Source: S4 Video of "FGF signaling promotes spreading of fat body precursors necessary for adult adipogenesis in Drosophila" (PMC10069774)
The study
The authors film living Drosophila pupae during metamorphosis to find out where the adult fat body (adipose tissue) comes from, how its precursor cells behave in the abdomen, and whether FGF signalling plays a part. Heartless (Htl) is an FGF receptor.

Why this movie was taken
It is part of the test of FGF signalling and looks at a reporter for the receptor gene. Genotype htl-GAL4 > UAS-GFP: GFP (white) marks cells in which the htl-GAL4 driver is active; it is a reporter, not the Htl protein itself. No other manipulation is described. Single panel, ventral view of the abdomen of a live pupa taken out of its case, legs moved anteriorly out of the frame. Confocal, maximum projection of 60 planes, 4 min between time points, about 23 °C. The printed clock is hours:minutes after puparium formation (APF), from 30:00 to 30:28 in the frames seen. A title card overlies the dimmed opening image. Scale bar 100 µm. The paper does not name the various GFP-positive structures individually.

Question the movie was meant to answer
Which cells in the ventral abdomen show htl-GAL4 activity at this stage, and do they move?

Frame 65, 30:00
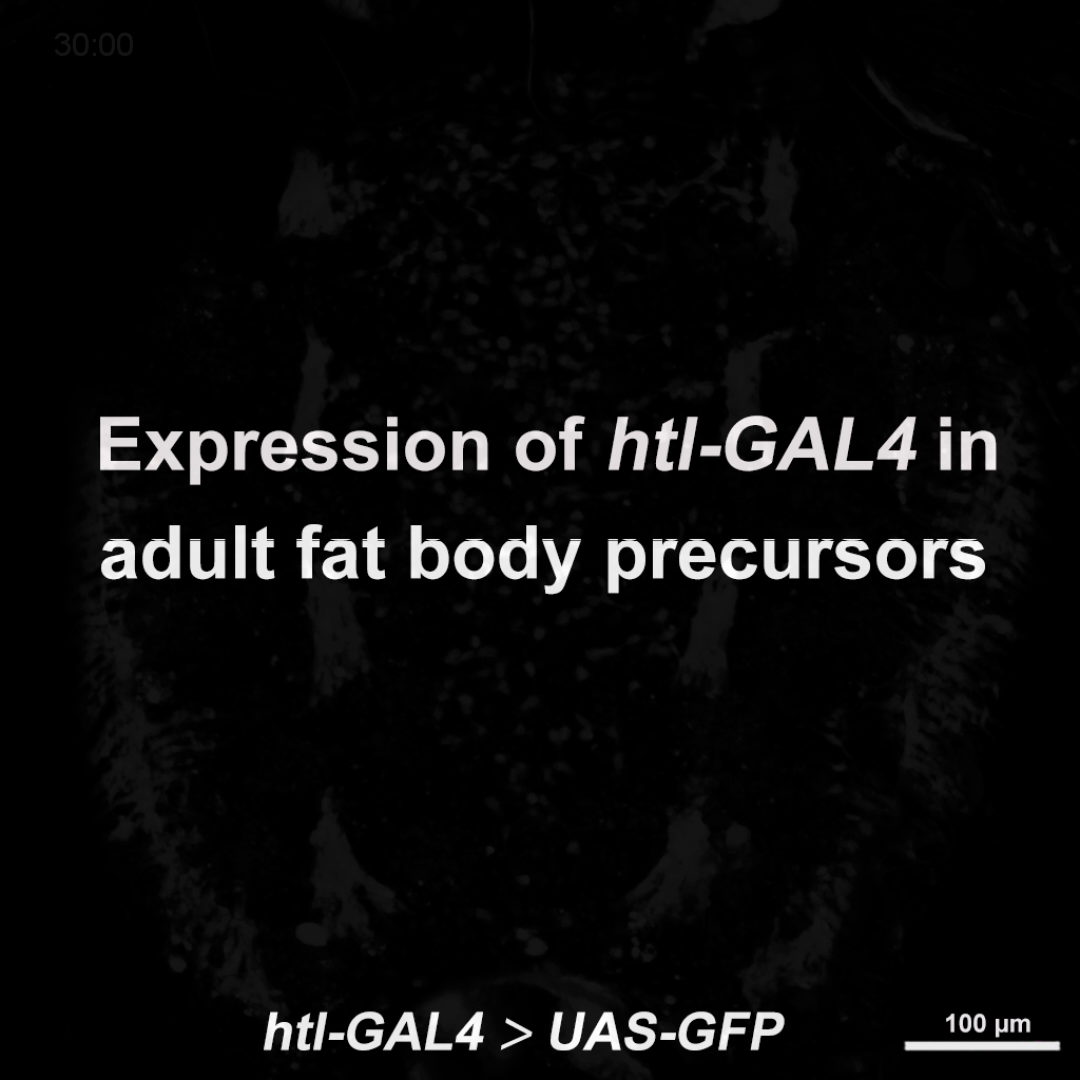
The ventral abdomen of this pupa is being rebuilt for adult life. In *Drosophila* metamorphosis, larval fat cells come loose and are eventually lost, while adult adipose tissue must be built from separate precursors; adult muscles form in the same period from myoblasts that fuse. Heartless is an FGF receptor, known from embryos to guide spreading and fate choice in mesoderm, and it also acts in pupal muscle founder cells. Here the htl-GAL4 driver switches on GFP, so the signal asks which cells use the receptor gene's regulatory region and whether they travel. GFP persists, so it can also mark cells that used the driver earlier, and it does not measure FGF signalling.

At 30 h APF the driver already marks several populations. Many small separate cells, roughly 10 µm across, some round and some elongated, lie scattered across the ventral midline region; they are the best candidates for the fat body precursors named in the title, though blood cells or unfused myoblasts cannot be excluded by shape. Paired, segmentally repeated bands flank them, and short parallel strips line the lateral body wall, both probably developing muscle. The image is dimmed under the title, so expression levels cannot be judged, and one time point cannot show migration.

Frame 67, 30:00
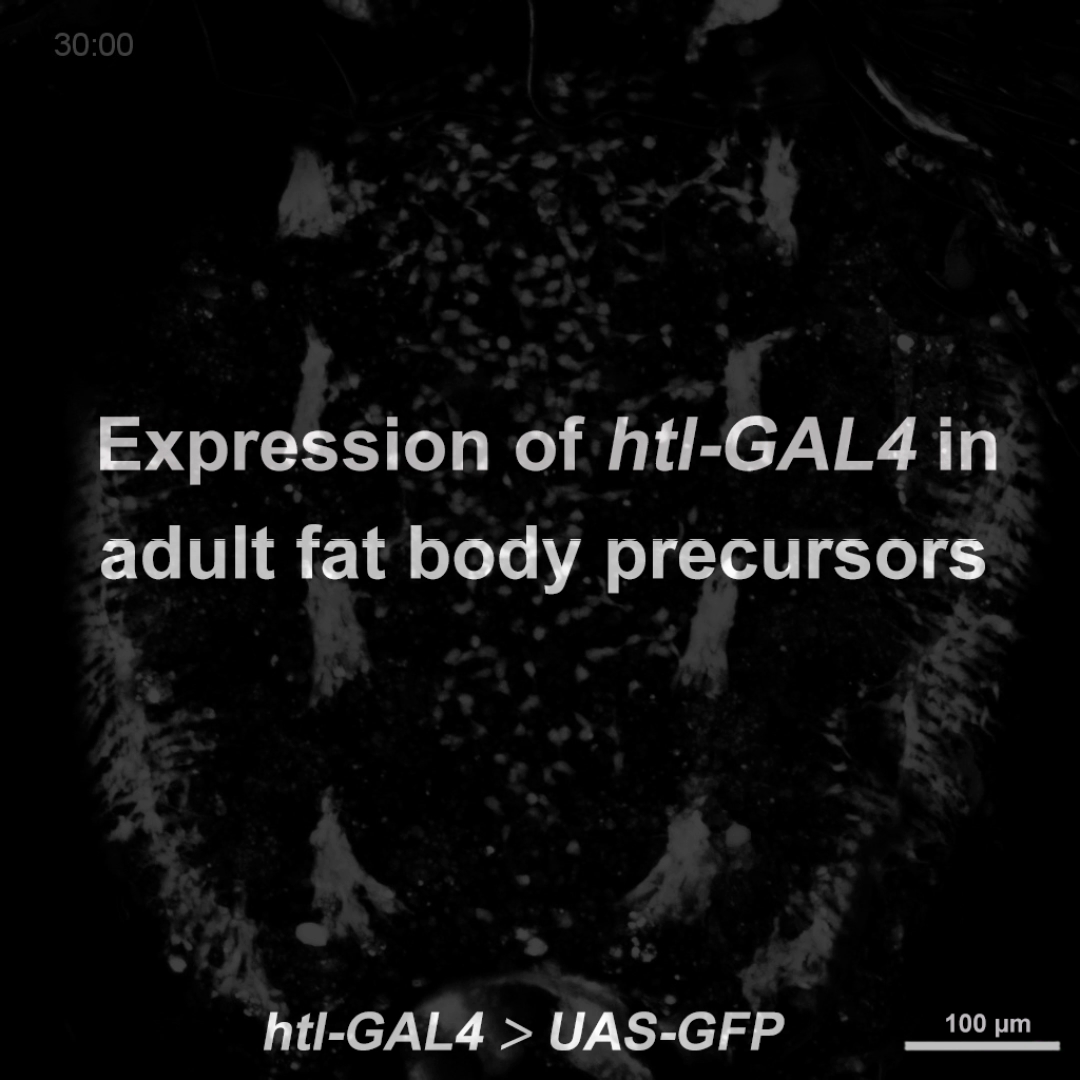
No biological time passes here: the clock stays at 30:00 and every cell holds its place, so the rise in GFP is the title fading, not the driver switching on.

The clearer view does sharpen who is using the driver. The separate cells are crowded at the anterior ventral midline and sparser toward the posterior, with few between the paired bands and the lateral wall. Such a gradient would fit precursors spreading from an anterior source, but a still image cannot tell spreading from cells that arose in place. Some of these cells are drawn out with thin processes, especially beside the most anterior bands, a shape typical of crawling mesenchymal cells; others are round. The paired bands look finely streaked along their length and fray at their ends, which supports the reading of muscle being assembled from aligned cells or fibres, though no muscle marker confirms it.

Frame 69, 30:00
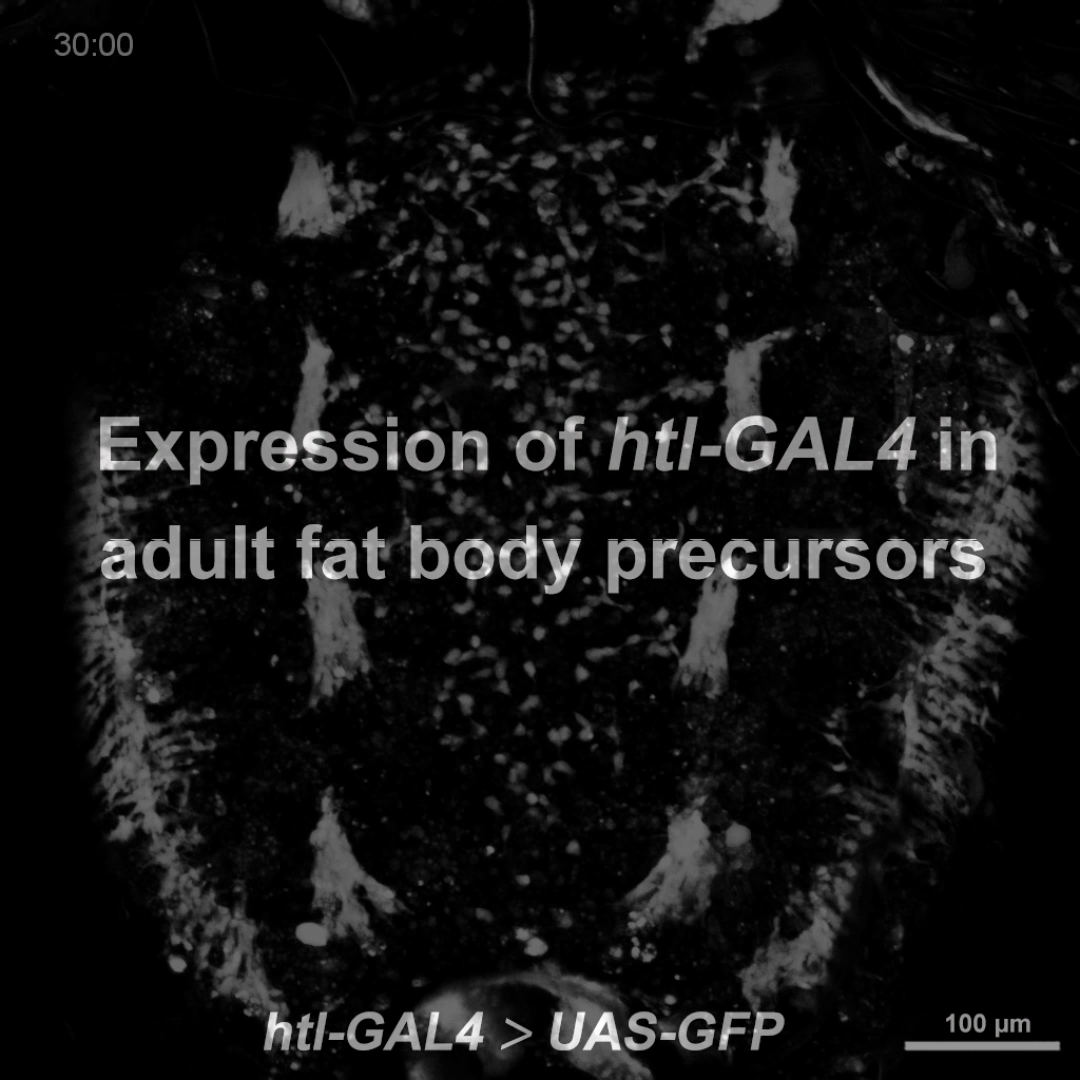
The pupa is still at 30:00, and every cell keeps its position and shape, so no migration or change in driver activity can be read here; GFP brightens everywhere together only because the title is fading.

The clearer view does strengthen the muscle reading for the lateral wall. The GFP-positive strips there lie side by side like the teeth of a comb, pointing roughly across the body, whereas the paired ventral bands run along it. In the adult fly abdomen, lateral muscles run dorsoventrally and ventral muscles lengthwise, so both sets match the expected layout and are probably muscles under assembly. The separate midline cells share no such common alignment, as expected of loose individual cells rather than a forming fibre, but this alone does not make them fat body precursors.

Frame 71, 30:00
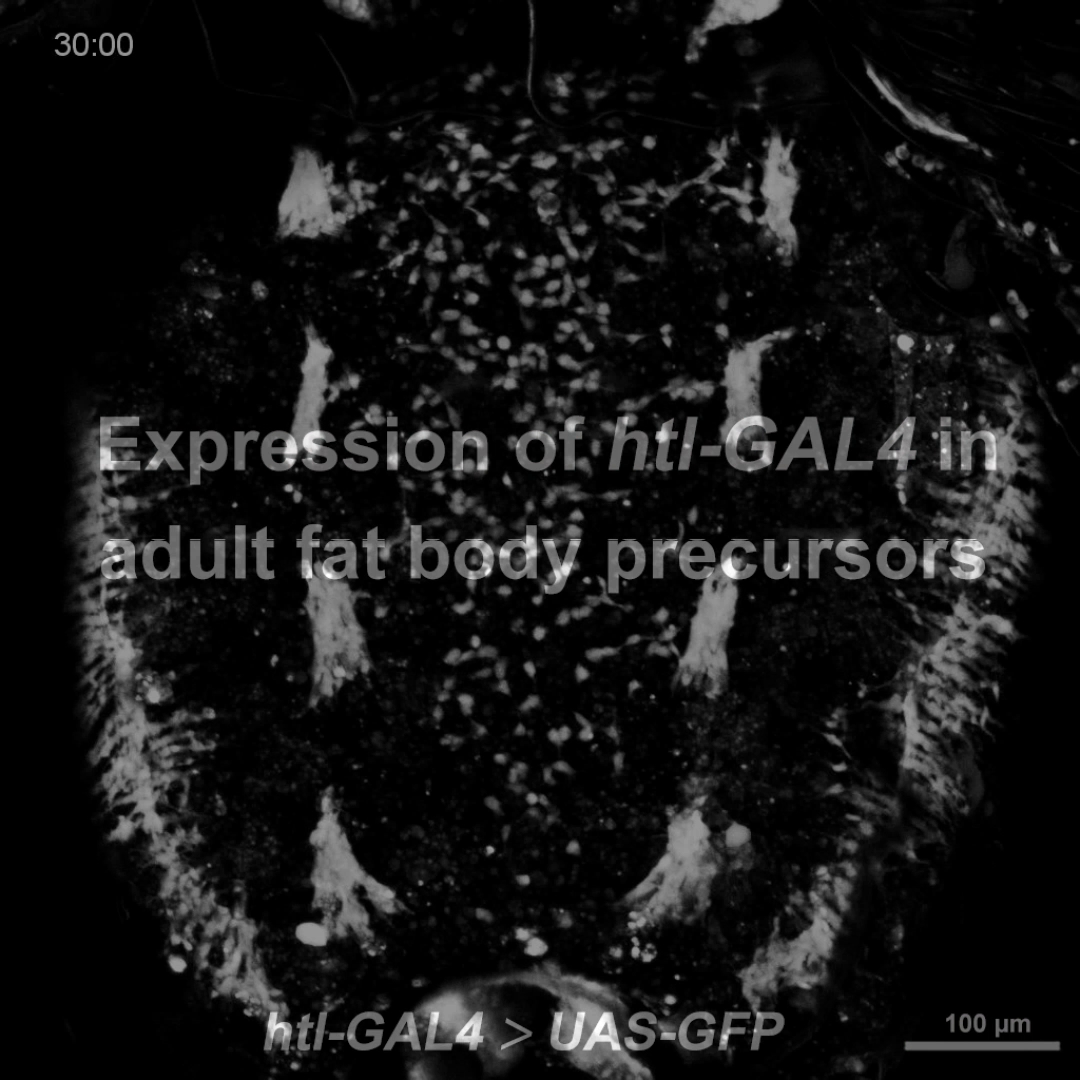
The pupa is still at 30:00 and no cell moves or changes shape, so the driver's activity has not changed; the brighter GFP is again only the title clearing.

One detail bears on how the paired bands are built. At the posterior end of a mid-abdominal band, small rounded GFP-positive bodies sit among the lengthwise streaks, and the band splits into tapering tips. In fly pupae, adult muscles grow as myoblasts fuse with founder-derived fibres whose ends seek attachment sites in the epidermis, so these could be unfused myoblasts and growing fibre tips. They could equally be loose cells lying above or below the band, since the projection flattens depth. That uncertainty also applies to midline cells that appear to touch the bands: contact cannot be assumed. Whether the separate cells travel independently of the bands will need later time points.

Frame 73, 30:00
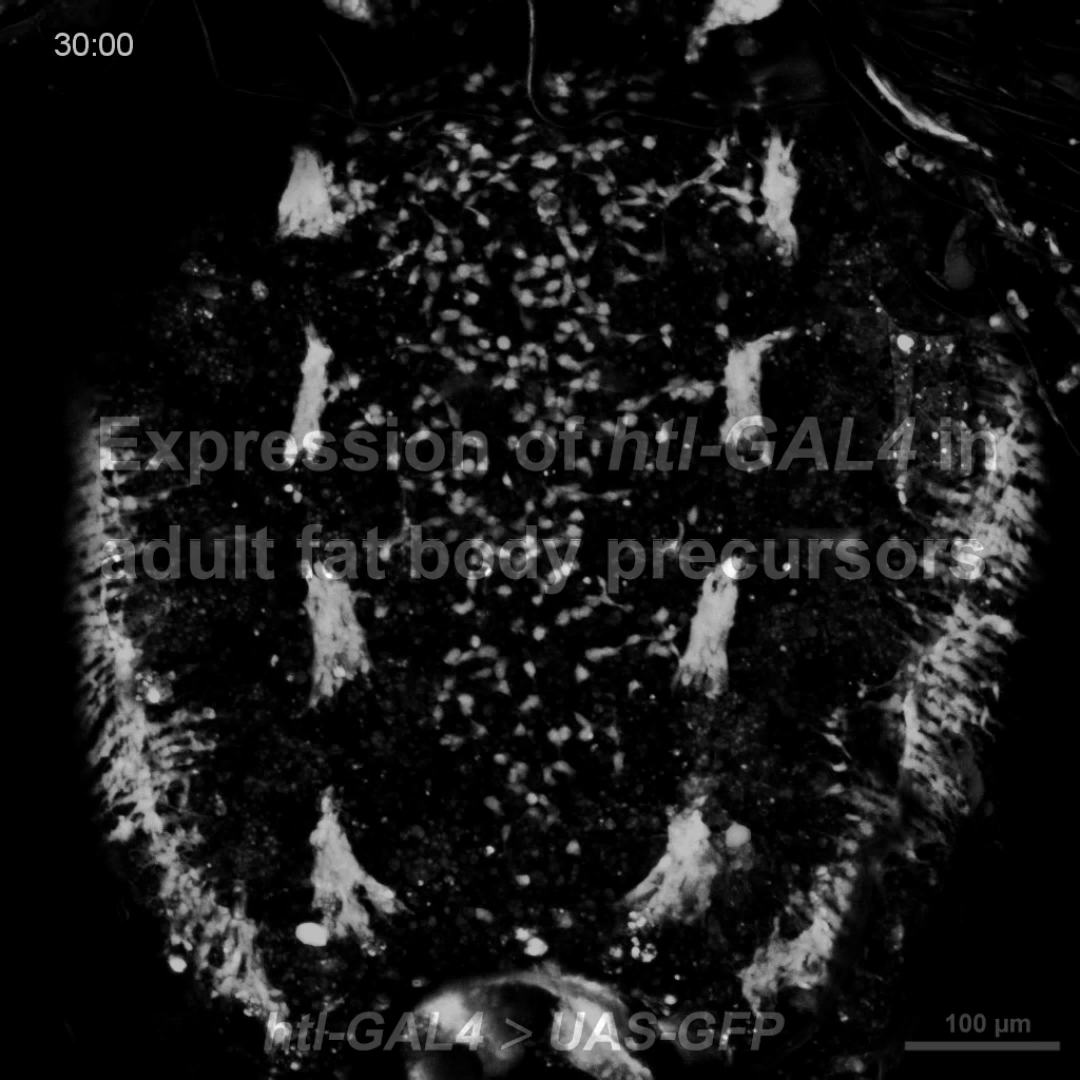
The pupa is still at 30:00 and the cells keep their places and shapes, so neither migration nor a change in driver activity can be read; only the title has faded further.

With the middle of the abdomen less covered, the separate GFP-positive cells can be seen to continue along the ventral midline past the levels where the paired bands stop and start again. The bands repeat segment by segment, as expected of muscles built within each segment, whereas the loose cells show no clear matching breaks. A population that ignores segment boundaries would suit cells that travel along the body, such as fat body precursors or blood cells, but cells born in every segment could give the same pattern. Very faint granular signal also lies between the bands and the lateral wall. It may be autofluorescence of larval tissue or engulfed debris, so it should not be counted as driver activity.

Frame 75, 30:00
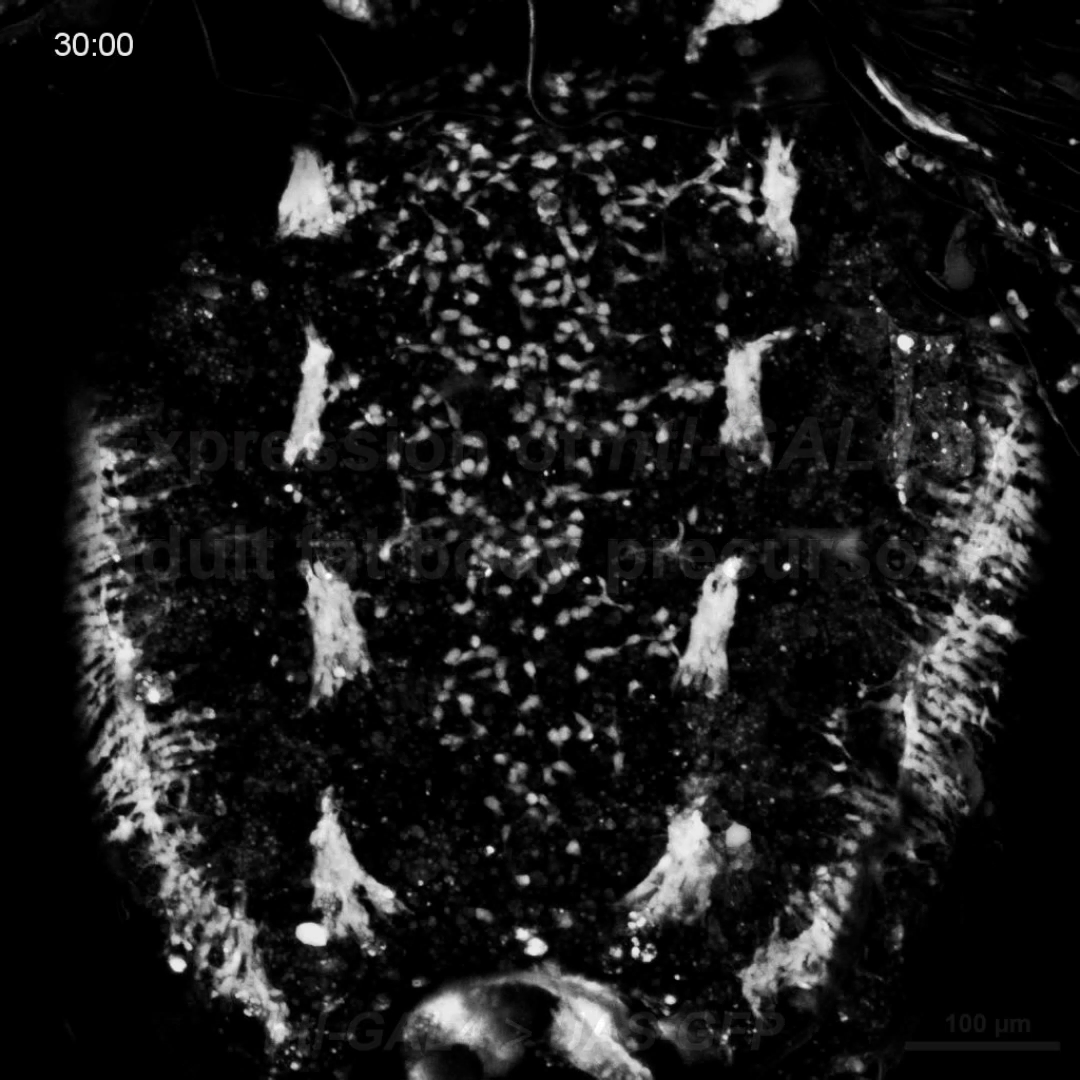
The pupa is still at 30:00, and every GFP-positive cell keeps its place and shape, so there is still no evidence for or against migration; the title is almost gone, and with it the dimming.

The clearer view helps interpret the faint granular signal between the bands and the lateral wall. Some of it gathers into rounded patches roughly 50 µm across, for example beside the most posterior bands, several times wider than the separate midline cells. Larval fat cells that have come loose are about this large and packed with droplets and granules, so these patches are probably larval fat lying deeper, seen by autofluorescence or weak GFP. If so, the driver is strong in small, candidate adult precursors and weak or off in the old fat, which would fit the two tissues having separate origins. No fat marker is present, and depth could also make these patches look dim.

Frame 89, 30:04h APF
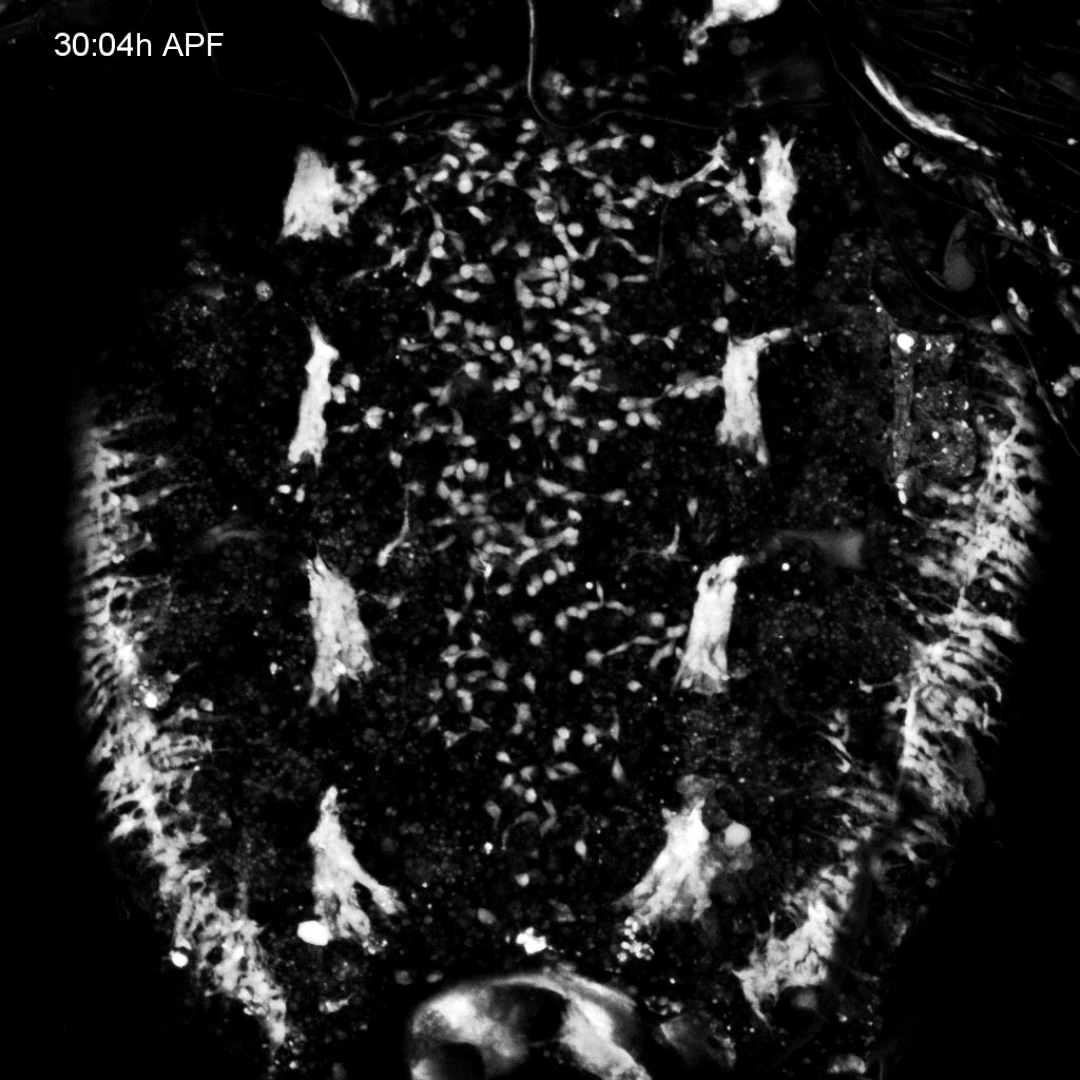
The first real time step shows that the separate midline cells are motile. In 4 minutes many shift by up to roughly a cell width and change outline: cells just medial to the most anterior bands draw out, and two branched cells farther back, one on each side of the midline, lose much of their spread-out ends and become slimmer. This fits crawling, with actin-driven protrusions probably extending and retracting, but one interval shows no common direction. Most cells keep their neighbourhood, which argues against blood cells drifting freely, though not against adherent ones that crawl.

The paired bands keep their shape and move only about 1 to 3 µm, so the midline cells are not simply carried along with them, as expected if the bands are anchored, growing muscle. Along the lateral wall the comb of parallel strips also persists. Thin links and loops between the strips change shape while the strips themselves hold their places, which suits settled fibres with more mobile myoblasts or cell processes among them, though no marker here tells these apart.

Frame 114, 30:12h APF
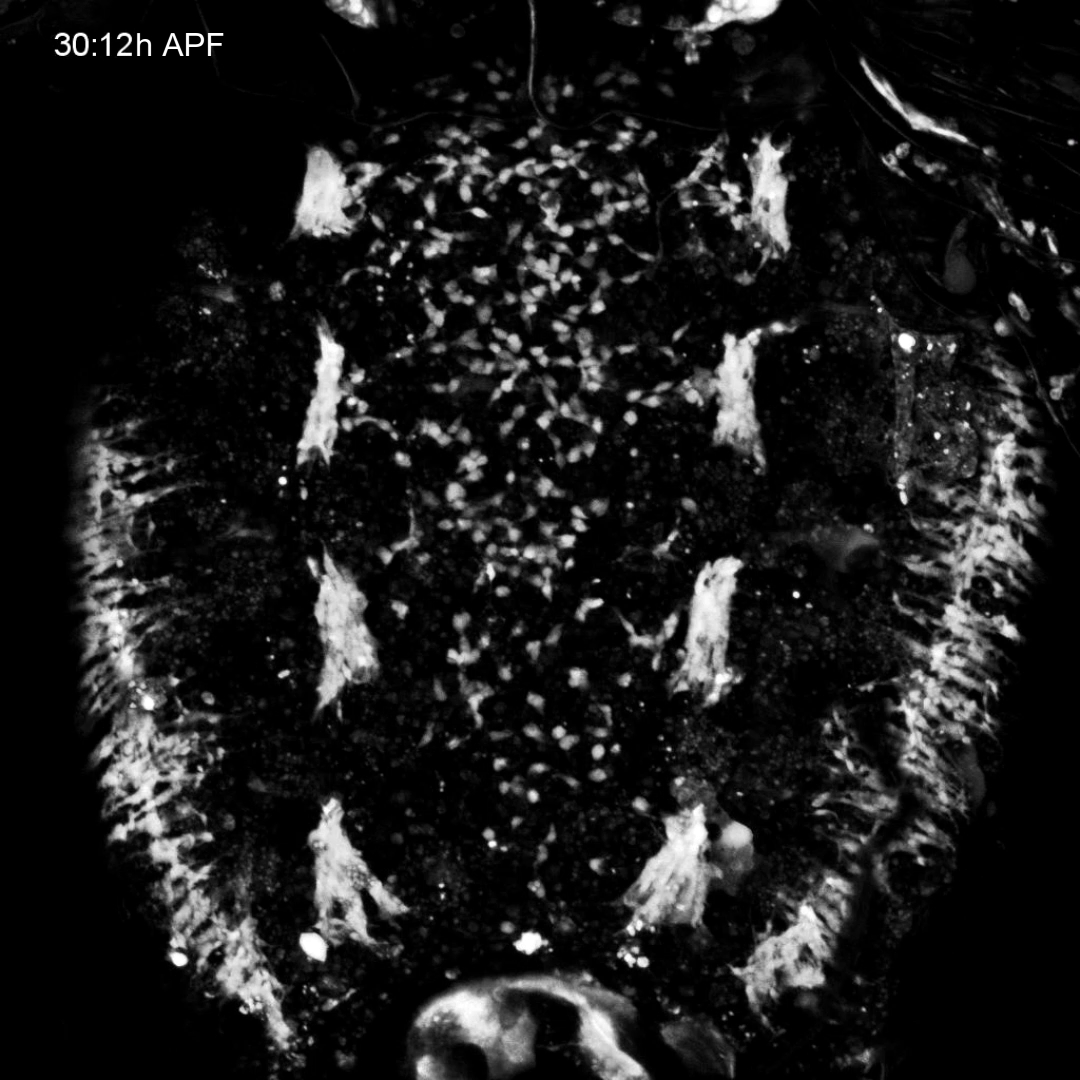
The midline cells keep crawling and exchanging neighbours. Within 8 minutes, local groupings have broken up and re-formed, including the ring-like cluster between the first and second pairs of bands, and too many cells have changed shape for most to be tracked confidently one by one. The population still stays crowded anteriorly and near the midline, so motility here looks more like local shuffling than a shared march, although slow net spreading could be hidden.

The two branched cells flanking the midline between the second and third band pairs behave differently. They stay nearly in place while reshaping, and one again spreads side branches after having become slim. They may be exploring with protrusions while anchored, or may be a separate cell type.

The left and right bands also draw toward each other over both steps, by about 12 µm in the first pair but only about 3 µm in the last, while bright spots near the lateral wall stay put. Opposite movements on the two sides rule out a simple shift of the body. The bands keep their form, so they are probably carried by narrowing ventral tissue rather than migrating, and inward cell displacements of similar size should be read cautiously.

